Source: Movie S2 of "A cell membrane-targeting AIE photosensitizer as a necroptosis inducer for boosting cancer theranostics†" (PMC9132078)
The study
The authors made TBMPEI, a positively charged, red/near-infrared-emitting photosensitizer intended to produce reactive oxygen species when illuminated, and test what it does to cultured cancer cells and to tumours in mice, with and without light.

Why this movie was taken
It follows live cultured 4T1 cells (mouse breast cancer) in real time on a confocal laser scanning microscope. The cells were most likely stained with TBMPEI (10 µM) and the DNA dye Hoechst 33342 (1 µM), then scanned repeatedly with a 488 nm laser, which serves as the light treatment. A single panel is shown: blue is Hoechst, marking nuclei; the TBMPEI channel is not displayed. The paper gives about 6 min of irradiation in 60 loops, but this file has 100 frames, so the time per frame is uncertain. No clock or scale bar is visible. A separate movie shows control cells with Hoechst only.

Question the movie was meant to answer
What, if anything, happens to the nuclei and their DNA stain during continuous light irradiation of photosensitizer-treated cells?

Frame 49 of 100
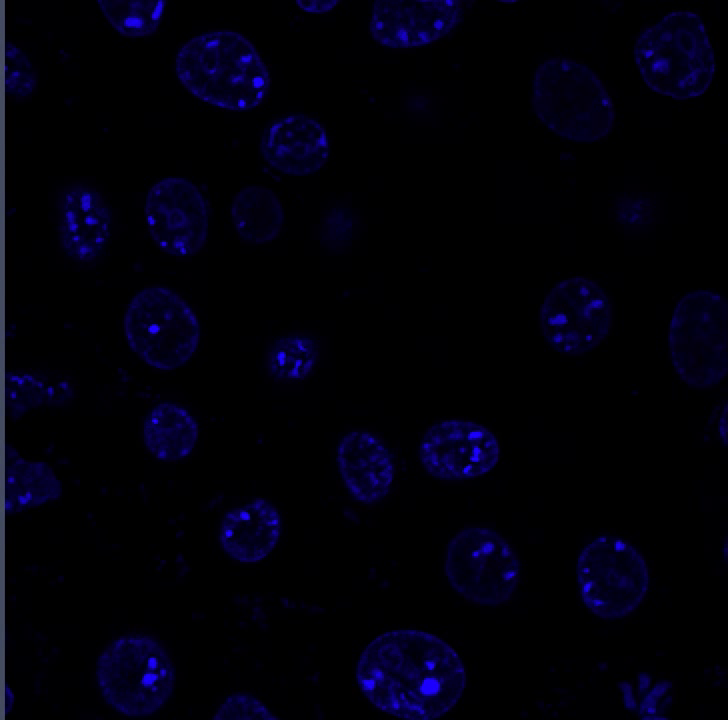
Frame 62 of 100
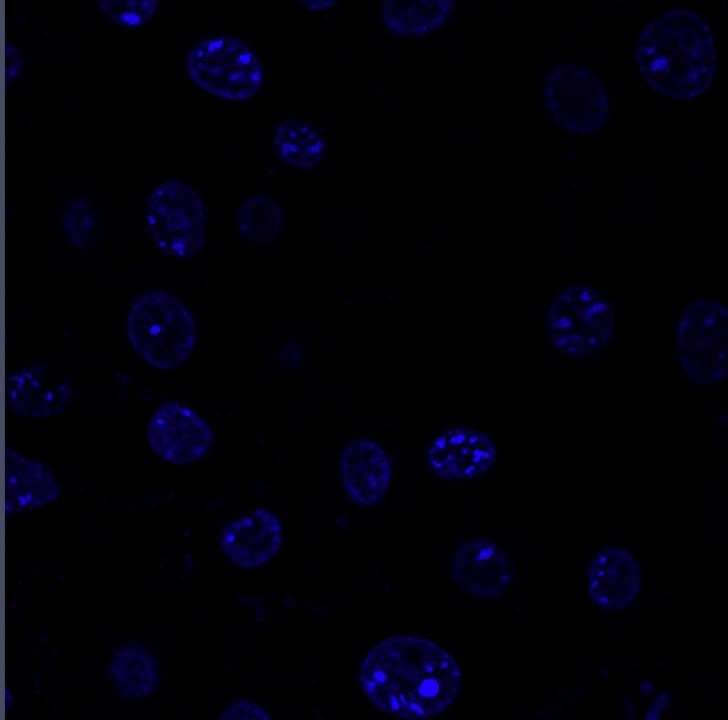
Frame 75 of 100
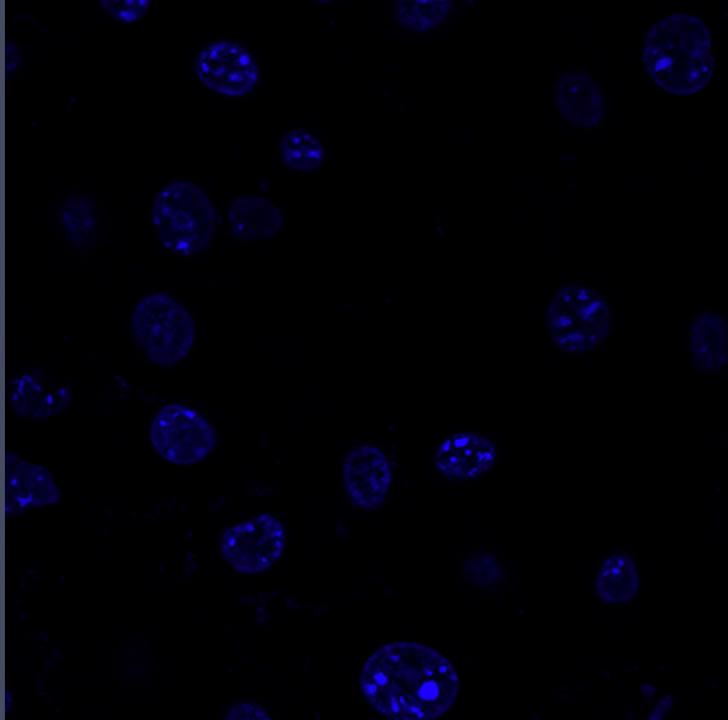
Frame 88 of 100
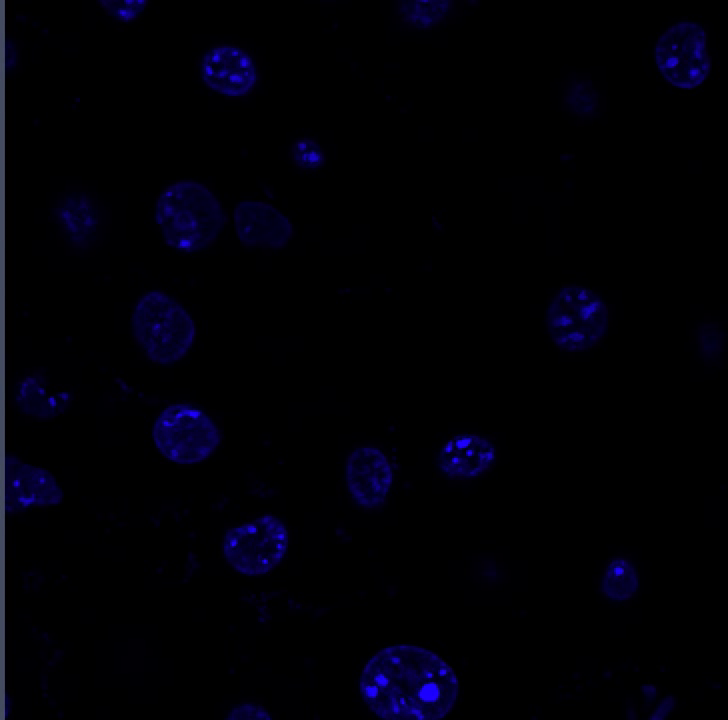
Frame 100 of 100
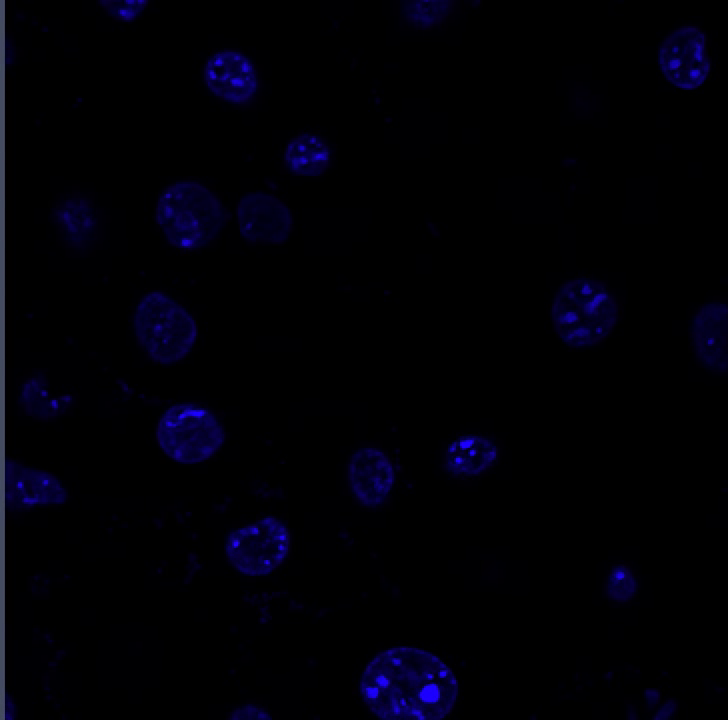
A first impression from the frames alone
Abrupt local jumps enlarge a small nucleus and shift its neighbours while distant nuclei stay still. Seen: between the sampled frames 91 and 94 the small nucleus goes from a tight cluster of spots to a broader profile with separate chromocentres. Earlier notes place this in one frame, 93, and record a smaller jump of the same group at frame 76. Nuclei elsewhere hardly change. Inference: stored tension or pressure is released locally, for example by a lost adhesion, a swollen cell or bubble giving way, or a neighbour detaching. The second jump restores area that had been lost, so it acts like a partial recoil. That the same group jumps twice suggests a stick-slip process rather than a single death event.

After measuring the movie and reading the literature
Swollen light-treated cells contract suddenly, one by one
The sudden nuclear jumps are real and coincide with single swollen, light-treated cells abruptly losing outline area at different moments (5 of 5 jump cells measured, one field), while the apparent enlargement of one nucleus is probably that nucleus coming back into focus.

Untested first: this experiment has no impermeant dye, no z-stack and no second treated field, so membrane rupture, cell volume and generality cannot be judged.

The jumps themselves are real. From frame 92 to 93 the small nucleus's Hoechst section grew from 1054 to 1770 px, the faint neighbour moved 4.75 px and the nucleus above 2.76 px. At 76 the neighbours moved too, but the small nucleus became smaller. Neither frame is a codec refresh, and two companion movies of the same field, in transmitted light and TBMPEI, jump at the same frames.

The membrane channel shows what moves. I measured inward movement of each cell's outline over frames 60-100. In 5 of 5 event cells the jump frame was the most inward, by 2.5 to 4.8 px against a scatter of 0.4-0.7 px; the cells contracted at 70, 72, 76, 90 and 93, once each. None of 6 comparison cells passed 1.5 px, though one reached 1.41 px at 91; two neighbours of the frame-93 cell moved outward then, as if pulled. Event cells were chosen by eye, so timing is tested but selection is not blind. Watershed areas confirm this cleanly in one cell, which grew 32% and then lost it, noisily in two, and per frame not at all for the small-nucleus cell.

So the first reader's alternative, a swollen cell giving way, fits, while one group slipping twice does not: different cells contract in turn. Whether the cause is membrane rupture, a blister giving way or lost basal adhesion is not shown.

Nuclear enlargement is better read as refocusing, on one nucleus: its pattern after the jump matches frames 75-76 (0.91-0.92) better than frame 92 (0.75), and its stain nearly doubled at similar spot brightness. The faint and upper nuclei did not show such a return. This is a caution about nuclear size in one plane, not a refutation of the paper's DNA damage.

The Hoechst-only control had no transmitted-light jumps, but ends at frame 60, where the treated field had only two event frames.

The passages I read report swelling, nuclear shrinkage and membrane loss, and Fig. 4B,C shows stills; no sudden contractions are described there. Swelling then contraction at lysis is known in pyroptotic macrophages, and a similar photosensitiser causes swelling and bubbles. This is a new case of a known kind. Fast z-stacks with an impermeant dye and a 100-frame control would decide it.

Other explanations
1. Stick-slip of one group under stored tension (first reader; 7%). For: one patch moves at 70, 76 and 93. Against: a different cell contracts each time, once each.
2. Lost basal adhesion letting one cell recoil (15%). For: would also shrink one outline and pull neighbours; basal adhesions are not visible. Against: cells swell beforehand (right cell +32%), borders stay joined. Not excluded.
3. Blister or bubble giving way above or inside the same cell (20%; overlaps the favoured view). For: smooth granule-free regions change at 76 and 93. Against: no bubble was seen to vanish.
4. Sectioning effect: a domed cell sinks or tilts, so its outline in one plane shrinks without volume loss (20%). For: single plane only. Against: neighbours move inward at the same time.
5. Stage or focus jump, splice, codec (under 3% together). Against: local, staggered, three separately encoded movies, wrong frames for refresh.
6. True nuclear swelling at 93 (8%). For: transmitted ring fit 25 -> 35 px. Against: fit centre moved 11 px, so it probably changed rings; stain doubled at similar spot brightness.

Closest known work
Nearest: PMC6294780 (passages opened): pyroptotic macrophages; single-cell volume rises up to 50% and contracts after lysis, with sudden rupture. Same: swelling then contraction of single cells. Differs: gasdermin pyroptosis, frames 1.5 min apart, lysis marked by Sytox Green. Left as new: staggered contractions within one scan in a packed photosensitised layer, with neighbours pulled along.
PMC9561775 (passages opened): membrane-anchored AIE photosensitiser; light gives swelling and large bulging bubbles. Same trigger class; no sudden contraction in the passages read.
PMC4284736 (passages opened): membrane-near photosensitiser gives necrotic condensed nuclei in HeLa; fixed time points.
PMC10657445 (passages opened): NINJ1 responds to swelling in regulated necrosis; nothing on single-cell collapse found. PMC10987646: search opening only.

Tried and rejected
Codec refresh, global drift or focus, tear or splice. Mislabelled displacement columns not used. Faint-nucleus threshold area merged with its neighbour after frame 85. Transmitted ring fit probably changed rings. Points of strongest flow convergence were not always at the contracting cell's centre (at 93 on its left border, at 90 in its upper part) and local divergence of up to +0.19 also occurred. Watershed areas for 'big' and 'upper' unusable, 'small' and 'below' leaky, replaced by the border test. TBMPEI signal inside cells gave no clear mark of entry at the jump. TBMPEI tile score on the right peaks at 73, a refresh frame, instead of 72.

